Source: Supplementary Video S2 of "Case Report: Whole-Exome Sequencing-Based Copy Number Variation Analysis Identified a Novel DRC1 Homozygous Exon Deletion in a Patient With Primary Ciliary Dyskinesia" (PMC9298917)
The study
The authors examine a 19-year-old man suspected of having primary ciliary dyskinesia, a disease of motile cilia, whose routine exome analysis gave no diagnosis. They combine genetic analysis with tests of his nasal cilia and sperm.

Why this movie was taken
It is the normal-control recording for high-speed video microscopy of cilia, to be compared with the patient's. The sample is a nasal brush biopsy, with no genetic manipulation or drug treatment described. It was imaged on an upright Olympus BX53 microscope with an sCMOS camera. The image is a single greyscale transmitted-light view with no fluorescent marker. Frame rate, real duration and scale are not given. The file has 2000 frames.

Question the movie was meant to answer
How do the cilia of this control sample beat, in frequency, amplitude and pattern?

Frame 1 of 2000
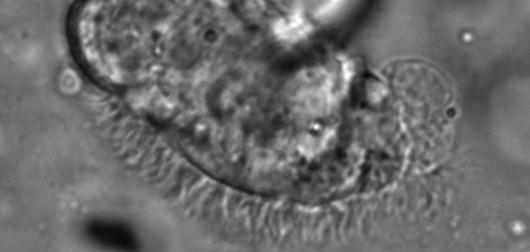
This clump of nasal epithelium, brushed from a control donor, carries motile cilia along its free apical border, while its cell bodies are packed behind that edge. The tissue is unlabelled, so the contrast comes from refractive differences between cilia, cytoplasm and medium. From other work, each multiciliated cell bears a few hundred cilia, each built on a 9+2 microtubule axoneme. Dynein arms use ATP to slide neighbouring doublets, and structural links and regulatory complexes turn that sliding into bending. A fast effective stroke and a curved recovery stroke, slightly offset between neighbours, normally propel mucus along the airway. Defects in these parts can stop, slow or stiffen the beat, so this recording sets the reference for frequency, amplitude and pattern in the patient.

Here the ciliary coat is dense and nearly continuous along the convex border, and many shafts are separately resolved. Cilia stand fairly upright in the middle of the border and slant on the flank, which could reflect stroke phase, surface curvature or both. The pale, rounded, granular body at one end is probably a swollen or detaching cell, a common result of brushing. A single frame captures only posture, so whether these cilia beat, and how well they coordinate, remains to be seen.

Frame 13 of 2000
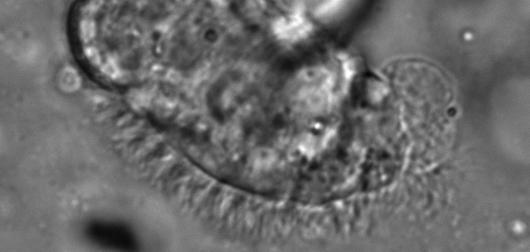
The control cilia are beating: shafts along the flank change angle and curvature between successive views while the apical border beneath them barely moves. Flank cilia go from closely packed and slanted, through visibly hooked, to straighter, more extended shafts, and then regroup into coarser tufts. Along the middle of the border, the separate upright shafts give way to a more bent, overlapping fringe. This makes stroke phase, rather than surface curvature alone, part of the earlier slant. Bending along the shaft implies that dyneins are actively sliding doublets; passive rocking of the clump would have carried the cell bodies along too.

Neighbouring groups hold different postures at the same moment, as expected if they are phase-shifted, but too few views are available to establish a travelling wave or tell effective from recovery strokes. Frequency cannot be derived without the frame rate. The subtle shimmer over the cell bodies may come from out-of-focus cilia on another face. The rounded pale cell is essentially unchanged.

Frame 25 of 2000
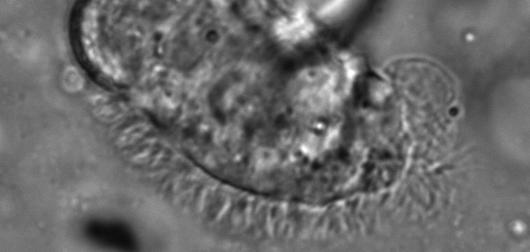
The axonemes keep bending and recovering, and the activity extends around the border to the end beside the swollen cell. Cilia there, blurred and indistinct before, now spread into a fan of long, separately visible shafts. That end is therefore ciliated and changing posture too, although shafts moving into the focal plane may account for part of the change.

On the upper flank, cilia curl into hooked bundles, re-extend into straighter slanted shafts, then show a curved, bundled posture again within about 12 file frames. Most of the flank is still moving away from its starting posture at this point, so this quick return is not a completed beat. A beat may pass through more than one curved shape, or neighbouring groups in the dense coat may curl one after another. Either way, the bending is active and repeated, not a single deflection. Cilia in the middle go from a blurred fringe to upright, separate shafts while the flank is bent, so the two regions are in different parts of their stroke. That could reflect a metachronal offset or simply different beat rates; this stretch is too short to tell. The cell bodies and apical border shift only slightly, too little to explain the bending.

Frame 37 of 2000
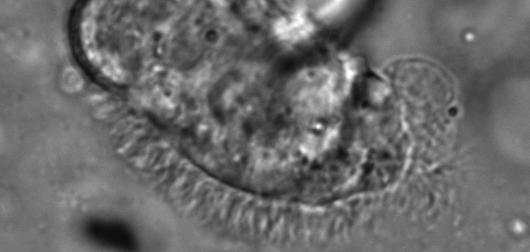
The control cilia continue to bend and re-extend, and curvature now shows up at different places along the border at different moments. On the upper flank, shafts curl into a looped tuft and then partly open into shorter, less ordered bundles. The neighbouring cilia toward the middle straighten into slanted, nearly parallel rows, and some then arch again close to their bases. Axonemal bending that is phase-shifted between neighbouring cells, probably through hydrodynamic coupling, would produce this. The bend may be passing toward the middle, but one passage is not enough to call it a wave.

Mid-border cilia become a denser, more regular fringe of extended shafts, so neighbours there share a similar phase. Beside the swollen cell, the fan loses its separate shafts and shows small spots, much as it looked at the start. The group has therefore gone out and back once in about 36 file frames, while the flank has not yet returned to its starting posture, which suggests that it completes a beat sooner. The spots are probably cilia tilted out of focus or seen end-on, so part of the stroke may leave the image plane and projected amplitude would be underestimated. The apical border stays nearly fixed.

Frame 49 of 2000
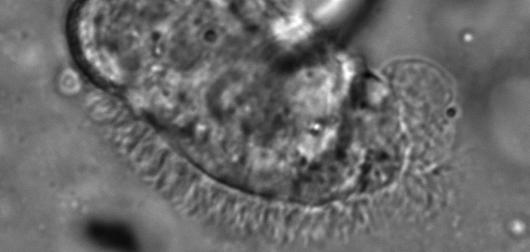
The control cilia on the flank come round to something close to their opening posture, so they complete about one beat here, after roughly 45-52 file frames, or 11-13 distinct images. On the way, looped tufts open into long, smoothly arched shafts. They then become straighter, nearly parallel and slanted, with one group kinked toward its tips, before regrouping into a dense, shorter-looking fringe. Curvature spread along the shaft at one moment and confined to its outer part later could come from a bend travelling from base to tip, as is typical of a recovery stroke. Individual cilia cannot be followed in this dense coat, so this is only a possibility. The flexible, changing curvature argues against a stiff, rod-like beat here.

Mid-border cilia stay extended and change less, and they have not returned to their starting posture when the flank has. Beside the swollen cell, short shafts reappear near the border as that group starts another excursion. The small round body at the flank's end shifts more than the clump, perhaps pushed by local flow. Stroke speed and wave direction remain unresolved.

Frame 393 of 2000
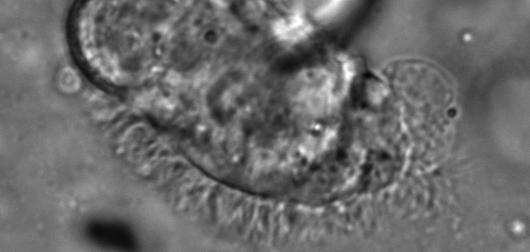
The control cilia keep beating over many cycles with no visible loss of reach, flexibility or ciliary cover, so the axonemes evidently still have enough ATP. The apical border and swollen cell are almost unchanged, which argues against progressive damage during the recording.

On the upper flank, cilia arch close to their bases, curl into loops, extend into slanted, nearly parallel shafts, then arch again at the same place after roughly 48 file frames, or about 12 distinct images. That agrees with the first flank beat, so flank cilia probably need about 45-50 file frames for a cycle, with several distinct images in each phase.

Within this beat, strong arching appears first on the upper flank and some 16-20 file frames later in cilia nearer the middle, while the upper flank is curling and opening. This strengthens the case for a metachronal wave along the flank toward the middle, probably coupled through the fluid. Frequency in hertz and the fast-stroke direction remain undetermined.

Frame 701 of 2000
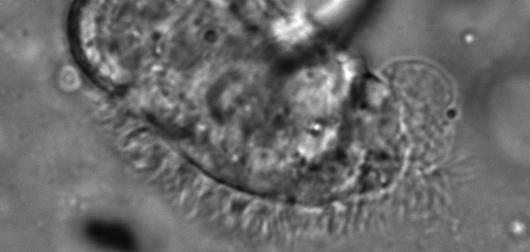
The control epithelium keeps up a sustained, flexible beat. The axonemes still bend as deeply as before, with no obvious loss of length, cover or reach, so dynein activity and its ATP supply have evidently held. The apical border and swollen cell remain almost unchanged.

On the upper flank, cilia loop over near their bases, open into finer, nearly parallel slanted shafts, then gather and arch into loops again. A looped posture is back after roughly 36 file frames, but over this longer stretch flank activity as a whole still repeats about every 45-50. The shorter return therefore probably reflects different groups curling or cycle-to-cycle variation, not a faster beat. Mid-border shafts are often upright while the flank is curled, but they repeat more slowly, at roughly 55-65 file frames. The two regions therefore drift in and out of step instead of keeping a fixed phase offset.

Beside the swollen cell, the fan is clearer than before, and its long shafts change less than those on the flank while repeating faster, about every 34 file frames. These cilia make a small, quick beat in projection. They may be beating partly out of plane, although a restricted beat near a damaged cell would look similar.

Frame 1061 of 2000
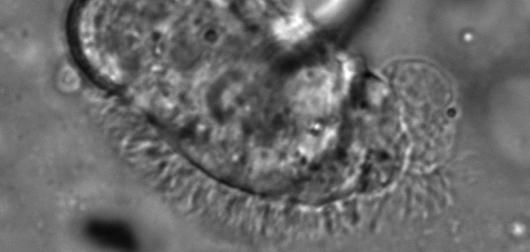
The control cilia hold the same beat after many more cycles: their reach, curvature and cover are essentially as before, and the swollen cell and apical border have not visibly deteriorated. Dynein-driven sliding and its ATP supply therefore still seem to be intact in this brushed tissue.

Upper-flank cilia go from slanted, nearly parallel shafts to deep, looped arches, then open and regain a similar slant. A roughly similar slant appears after about 36 file frames, but the flank as a whole still cycles about every 46, so this resemblance does not shorten the beat. While the upper-flank arches open, strong curvature appears farther along the flank toward the middle, so neighbouring cells probably pass through the bend in sequence. That order again supports a metachronal wave moving along the flank toward the middle, though cilia stay in step only over short distances.

Mid-border shafts and the fan beside the swollen cell change less in projection, consistent with partly out-of-plane beating. They also keep their own rhythms, slower in the middle and faster at the end beside the swollen cell. Effective and recovery strokes remain unassigned.

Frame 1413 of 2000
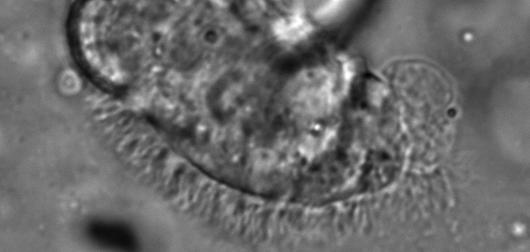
The control cilia still beat with the same reach, flexibility and cover after many more cycles, so dynein activity and its ATP supply have evidently held through most of the recording. The apical border has not receded and the swollen cell has not visibly enlarged, so any brushing damage is not progressing.

Upper-flank cilia curl into arches, open into slanted, nearly parallel shafts, then arch again after only about 24 file frames. The dominant flank rhythm in this stretch is still about 47 file frames, with a weaker component at about half that. One beat probably includes two curved postures, as expected if the shaft bends in both its effective and recovery halves, although groups curling in turn would look alike. The dark rim where the rounded flank meets the cilia becomes longer and thinner, then blunt again, at nearly the same rhythm as the flank cilia. The cell edge may be flexing slightly under ciliary load, although cilia crossing it out of focus could look the same.

Flank and mid-border cilia are again at different stages, as their different beat periods would produce. The fast stroke cannot be assigned from these views.

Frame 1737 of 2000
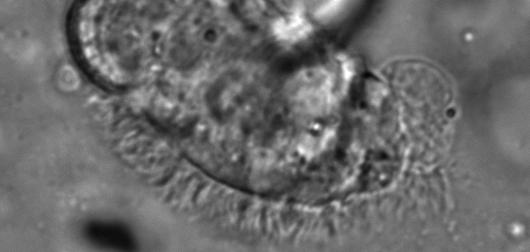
The control epithelium is still beating with full reach, flexibility and cover, and with no visible retreat of the apical border or growth of the swollen cell, so its axonemes evidently remain supplied with ATP late in the recording. Upper-flank cilia open out of a loop, stay extended and slanted, arch again from near their bases, then fold back into a loop. This sequence takes about 48 file frames, or roughly 12 distinct images, which matches the flank's dominant rhythm.

The loop opens within about 6-12 frames, whereas re-arching and folding take closer to 18. The slower, curled phase may be recovery, but this is one group in one cycle and stroke direction remains uncertain. Arching starts on the upper flank and then appears in neighbours nearer the middle, strengthening the case for a metachronal wave in that direction along the flank. Mid-border cilia stay more upright and beat more slowly, at about 56 file frames, so they cannot hold a constant phase with the flank. Partly out-of-plane beating there remains plausible.

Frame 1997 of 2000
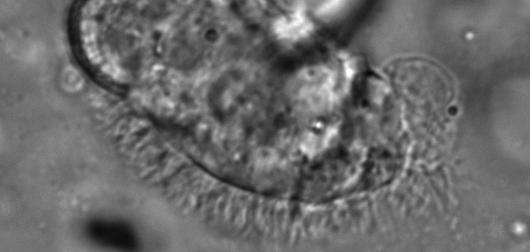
The control cilia finish the recording still beating with full reach and flexibility along an intact border, so ATP supply and dynein activity have held throughout. Upper-flank shafts go from hooked bundles to straighter slanted rows, arch from near their bases and flatten, straighten into parallel shafts, curl again, and end in short bundles loosely like the starting ones.

Curled postures come only about 18 file frames apart here, but the whole 48-frame sequence ends near where it began, as one flank beat should. Two curved phases within a beat, or neighbouring groups curling in turn, explain the shorter spacing better than a quicker beat. A fast opening and slow curling remain a provisional reading.

Mid-border cilia stay more upright and keep their slower rhythm. The dark streak crossing the mid-border at the end is not new: it has darkened and faded there since frames 49-61, repeating at roughly the mid-border beat period. It is therefore more likely an out-of-focus ciliary tuft or a rhythmically flexed cell edge than a strand of mucus.

As a reference, this sample shows a wide, flexible beat on the flank, locally metachronal, with neighbouring stretches beating at different rates; frequency in hertz still needs the frame rate.

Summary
This brushed strip of control nasal epithelium kept a dense coat of motile cilia beating along its free border throughout. From other work, axonemal dyneins use ATP to slide doublet microtubules, and structural constraints turn sliding into bending. Here, upper-flank shafts repeatedly looped, opened into slanted parallel rows and arched again (frames 1-49, 341-393, 1689-1737). Fringe reach and motion did not decline, so energy supply and dynein activity evidently lasted. The border does not share one rhythm: the flank repeats about every 45-50 file frames (11-13 distinct images), the middle about every 57, and the stretch next to the swollen cell about every 34. The fan there makes only a small beat. The apical border and swollen cell barely changed, so brushing damage was not visibly progressing. The clump rocks by only a few pixels, about every 52 file frames, close to the flank's rhythm, so it is probably pushed by its own cilia; the small round body beside the flank moves farther and is only partly in step with it, which fits local flow.

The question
Largely answered, except in absolute units. Pattern: the flank bends flexibly and widely. Posture lags progressively from the upper flank toward the middle, so a metachronal wave in that direction is probable, but cilia stay in step only over short distances. Flank, middle and swollen-cell end are not phase-locked to one another. In zebrafish nose, cilia likewise form patches of different frequency, with synchrony kept local (PMC9940908). Effective and recovery strokes remain unassigned. Amplitude: group lean swings through about 45 degrees on the flank and 25 in the middle, both underestimates where beating leaves the focal plane; distance needs a scale. Frequency: about 0.083, 0.070 and 0.119 beats per distinct image in the three regions, a 1.7-fold range; hertz needs the camera rate. Shorter returns of 18-36 frames on the flank are not its beat period. In the companion Video1, probably the patient's, the fringe mostly fluctuates every 36-44 file frames, within this control's range, and changes less; softer focus and an unconfirmed frame rate make both comparisons weak.

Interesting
1. Neighbouring stretches of one border beat at different rates. Confidence is high for the difference, low for its cause: cell-intrinsic dynein or calcium state, local load or damage near the swollen cell. Healthy brushings can contain dyskinetic areas, on about 20% of ciliated edges in one study of children (PMC7545929), so the small, fast beat at that end need not mean disease. Calcium imaging with high-speed video would test this.

2. The cell edge may flex under ciliary load. The flank's dark rim and a dark streak at the middle both vary at roughly their local beat rhythm (frames 49-61, 1413, 1997). Confidence is low, because out-of-focus cilia could mimic this. Tracking internal granules while beating is reversibly stopped by cooling would test it.

3. Nearby particles oscillate at the clump's rocking rhythm yet travel almost nowhere. The cilia evidently stir the medium or shake the sample, but net transport is not shown; the particles may be stuck, outside the flow, or recorded too briefly. Confidence is high that displacement is small, low on why. Tracer beads added at the ciliary tips would measure transport.

